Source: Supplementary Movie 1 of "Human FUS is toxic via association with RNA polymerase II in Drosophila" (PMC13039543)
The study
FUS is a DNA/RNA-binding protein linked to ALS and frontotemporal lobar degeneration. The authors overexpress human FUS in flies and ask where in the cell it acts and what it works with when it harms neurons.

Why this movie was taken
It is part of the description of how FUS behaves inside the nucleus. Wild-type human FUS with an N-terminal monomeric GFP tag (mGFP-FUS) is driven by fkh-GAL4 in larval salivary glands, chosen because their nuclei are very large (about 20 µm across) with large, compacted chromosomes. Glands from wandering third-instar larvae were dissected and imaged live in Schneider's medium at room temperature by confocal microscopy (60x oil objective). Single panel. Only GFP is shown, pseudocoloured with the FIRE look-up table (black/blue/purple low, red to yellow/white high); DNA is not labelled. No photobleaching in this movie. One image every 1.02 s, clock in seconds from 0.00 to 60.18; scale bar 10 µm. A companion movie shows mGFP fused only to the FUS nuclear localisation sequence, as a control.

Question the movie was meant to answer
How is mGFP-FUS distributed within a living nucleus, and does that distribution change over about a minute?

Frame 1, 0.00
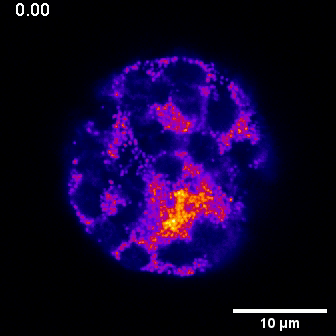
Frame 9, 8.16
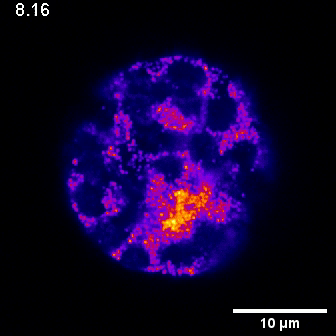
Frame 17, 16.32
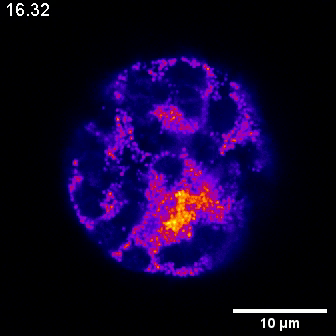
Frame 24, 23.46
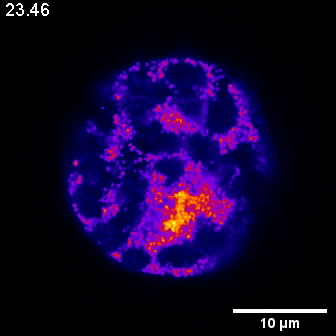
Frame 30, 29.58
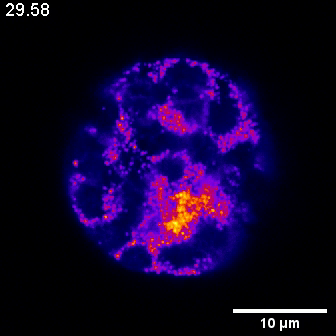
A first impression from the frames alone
A solitary mGFP-FUS punctum seems pinned at one site for most of the minute. Seen: a single dim punctum, separate from any territory, reappears at nearly the same place in many sampled images (about 5-7, 11-16, 21-23, 28-31, 43 and 50-58 s). Its only net shift is small and in the same sense as the drift of the whole nucleus. In the channel beside it, puncta patterns change between images. Inference: this assembly may be bound to a fixed site such as a chromosomal locus or nascent RNA, or caged in a pocket barely wider than itself. It would then be a second FUS population, immobile but tiny, unlike the persistent but large core. The notes treat puncta outside the core and the bright marginal sites as mobile.

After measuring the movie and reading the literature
A fixed dot at one nucleus's edge
In one living fly gland nucleus, one small dim dot in the FUS-GFP channel stays in place and steady in brightness for a full minute while neighbouring FUS dots rearrange within a second, but it lies in a notch outside the visible FUS-filled outline, so it is probably not FUS bound to a chromosome site.

What decides the biology cannot be tested here: no envelope, DNA or RNA label, no z-stack, and no bleaching of the dot. The result below is one dot in one nucleus.

The first reader saw correctly, and understated it. A small dot beside the left indentation is present in 60 of 60 frames, not in scattered intervals. Its brightness varies by about 11% and does not fade. As the nucleus creeps about 3 px, the dot follows (slope about 0.88, r above 0.9), which rules out a hot pixel or detector dust. The patch changes every frame, so compression did not freeze it. After registration it wanders 30-40 nm per axis and its mean-squared displacement levels near 0.5 px2. In the neighbouring channel, patch correlation falls to 0.23 after one second, against 0.96 for the dot; 0 of 200 channel patches matched it.

Some measurements weaken strict pinning. The dot lags the global drift by about half a pixel, and against the notch walls its displacement rises to 0.89 px2 at 40 s with no clean plateau.

The interpretation holds only in part. The dot is fixed, but not the only fixed thing outside the core: 12 other sites have high occupancy, and 5 of 10 fitted singly are moderately confined, all less tightly. It is also probably not within chromatin. It sits in a notch darker than almost all of the nuclear interior, 0.64 um from the FUS-filled outline, and is the only sharp punctum outside that outline. The notch glows 1.6 times more than a convex rim, but notches in the diffuse mGFP-NLS nucleus glow 1.4-1.5 times more than theirs, so out-of-focus light may be enough. Against this, a simple blur model under-predicts the notch (3.6 against 5.6), and a FUS-poor chromosome at the edge would look alike. A particle held at or outside the envelope is the best reading, at about even odds. Autofluorescence is not excluded.

Replication is poor. Movie 3 has no dot outside its outline; its one persistent marginal punctum is brighter and drifts more. The mGFP-NLS control has none.

The passages read report dynamic granules and relatively stationary large patches. The dot is visible in Fig. 3A, unmentioned, and Supplementary Fig. 2 shows none. Confined nuclear foci of Pol II are already published. The observation is solid; a locus-bound second FUS population is not established.

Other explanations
1. Intranuclear FUS bound to a chromosomal locus or nascent RNA (reader's idea), about 20%. For: confined, co-moving; FUS interacts with Pol II. Against: surroundings darker than nucleoplasm or chromosome areas; no DNA or RNA label; the paper's puncta were not overtly poly(A)-positive, though pre-mRNA cannot be excluded.
2. Intranuclear particle caged in a pocket barely wider than itself, about 13%. For: MSD plateau against the global fit. Against: needs tens of nm of free play, and the same outside-position evidence; plateau not clean against the notch walls.
3. Autofluorescent or debris particle stuck at the nucleus, about 16%. For: unusual place, steady signal, a single case, no repeat outside the outline in movie 3. Against: nothing similar around the mGFP-NLS nucleus, weak because it is one nucleus.
4. Camera-fixed artefact, codec residue, or different particles visiting by chance, about 1%. Against: drift following, changing patch, 60/60 occupancy, constant brightness.

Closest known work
Nearest opened: PMC8647360: elongating Pol II foci in HeLa show constrained, chromatin-like motion (D 0.0029 um2/s, alpha 0.69; heterochromatic PCNA foci 0.0009). Same: small, nearly fixed nuclear foci followed by tracking. Differs: other protein, thousands of foci, identified and intranuclear. What is left as new is only one steady, unidentified mGFP-channel dot at the edge of one FUS-expressing polytene nucleus.
PMC13039543 (source, opened): same cells and protein; dynamic granules and stationary large patches, no tiny fixed punctum.
PMC1853232 (opened): EAST-GFP in live salivary glands recovers extremely fast, no sign of a static scaffold; other protein, no puncta.
PMC8284321 (opened): FET granules and Pol II binding; passages read contain no FUS punctum tracking.
PMC10556777 (opened): cites Thompson 2018 on FUS/Pol II granules, which the search did not find and I did not read.
PMC4349088 and PMC6351838 (openings only): Drosophila nuclear-envelope invagination; not opened.

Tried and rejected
First drift fit failed (starting simplex too small), redone. Alternative blob near the notch wanders. Movie 3 margin site (58,175) looked non-recovering, but its bleach ratio was only 0.45 and it was not cleanly resolved; dropped. Slower brightness loss of movie 3's marginal punctum (-14%; regions about -22 to -31%) as proof of no exchange: rejected, n=1, and its late patch correlation is -0.04. Blur model for the control failed numerically; replaced by matched-distance rim intensities, so the notch argument rests on ratios, not a full optical model.

